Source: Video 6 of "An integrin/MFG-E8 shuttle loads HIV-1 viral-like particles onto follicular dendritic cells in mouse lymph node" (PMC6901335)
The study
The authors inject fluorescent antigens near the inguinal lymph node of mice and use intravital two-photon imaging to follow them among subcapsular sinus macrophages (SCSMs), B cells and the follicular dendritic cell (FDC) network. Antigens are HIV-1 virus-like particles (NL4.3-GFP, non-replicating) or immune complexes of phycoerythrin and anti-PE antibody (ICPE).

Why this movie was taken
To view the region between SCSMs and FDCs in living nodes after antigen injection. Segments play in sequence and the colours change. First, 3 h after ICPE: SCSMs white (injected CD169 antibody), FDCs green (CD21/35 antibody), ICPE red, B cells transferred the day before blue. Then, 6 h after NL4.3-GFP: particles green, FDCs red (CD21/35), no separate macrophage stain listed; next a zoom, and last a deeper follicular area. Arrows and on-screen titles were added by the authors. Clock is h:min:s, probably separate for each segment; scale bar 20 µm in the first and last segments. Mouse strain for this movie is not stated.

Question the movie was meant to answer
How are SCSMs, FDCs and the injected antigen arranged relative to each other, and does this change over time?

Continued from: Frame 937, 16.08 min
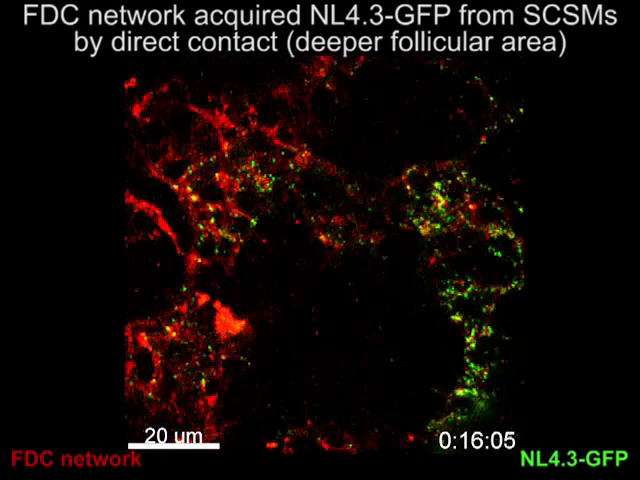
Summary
Lymph node follicles place antigen-catching macrophages close to FDCs, which display antigen for B cells. In the ICPE segment (0.00–3.16 min; clock 0–29.5 min), a CD21/35-positive strand extended from the FDC mesh toward the CD169-labelled macrophages. Their signals overlapped most clearly early on. CD169 then faded, probably through bleaching and focal drift together, and the strand became beaded, while B cells crawled past. ICPE stayed mainly near the sinus, with a deposit beside the strand from the first frames that came and went with the focal plane.

At 6 h after NL4.3-GFP (3.23–7.59 min), particles overlapped the outermost FDC processes, with GFP-laden cells, probably macrophages, along the sinus. In the zoom (7.66–14.26 min), a particle-rich band stayed in place while CD21/35-positive arcs bearing particles opened and re-formed below it, and a few CD21/35-bright cells without visible GFP crawled past at about 12 µm/min. In the deeper follicle (14.29–16.08 min; clock 0–16 min, with one minute replayed), particles dotted some FDC branches densely and others sparsely. The large-scale layout lasted while fine processes changed, partly through shifting optical sections. No particle was seen passing from macrophage to FDC.

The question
The movie answers this partly. It shows the arrangement clearly: macrophages line the sinus, the FDC mesh lies beneath, and an FDC-like strand overlapping CD169 spans part of the gap (0.00–0.76 min). NL4.3-GFP concentrates at the sinus-facing FDC edge (3.23–7.59 min) and also lies on deeper branches (14.29–16.08 min). Over time, this arrangement largely persists while contacts and fine processes vary, although focal drift and fading label obscure real remodelling. A companion volume shows particles mostly at the sinus floor at 6 h and also in the follicle at 20 h, so inward spread is slower than any segment here. Transfer by "direct contact" is not demonstrated: overlap cannot prove touching membranes, the GFP segments list no separate macrophage marker, and B-cell delivery or diffusion remains possible. The segments are separate, so they do not form a transfer time course.

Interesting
1. FDC branches carry unequal particle loads, and some CD21/35-rich strands are nearly bare (14.29 and 16.08 min). Access to antigen, or differences in complement or Fc receptor activity, could explain this. In other work the whole light-zone FDC network captures complexes first and only central cells with more CD21 keep them (PMC7614842), so early loading need not follow receptor density. I am fairly sure of the unevenness within these planes, but not of its cause. Volumetric imaging over hours to days, with complement or receptor blockade, would test it.

2. Large GFP-filled bodies sit between the two FDC networks and deeper in the follicle, shifting little and mostly together with the surrounding mesh (3.23–7.59 min). They could be resident phagocytes forming a second antigen store or clearing particles. I am moderately confident that they are sessile; their identity is a guess. CD169, CD68 and MerTK staining, followed by selective depletion, could test it.

3. Particle-dotted CD21/35 loops below the band open and re-form (10.48–14.19 min), and a similar loop appears in the deeper follicle (between 14.29 and 16.08 min). FDC processes may wrap B cells and let them sample antigen. Confidence is low, because the enclosed cells are unlabelled and the plane shifts. FDC-reporter mice given labelled B cells, imaged as fast volumes, would test this.

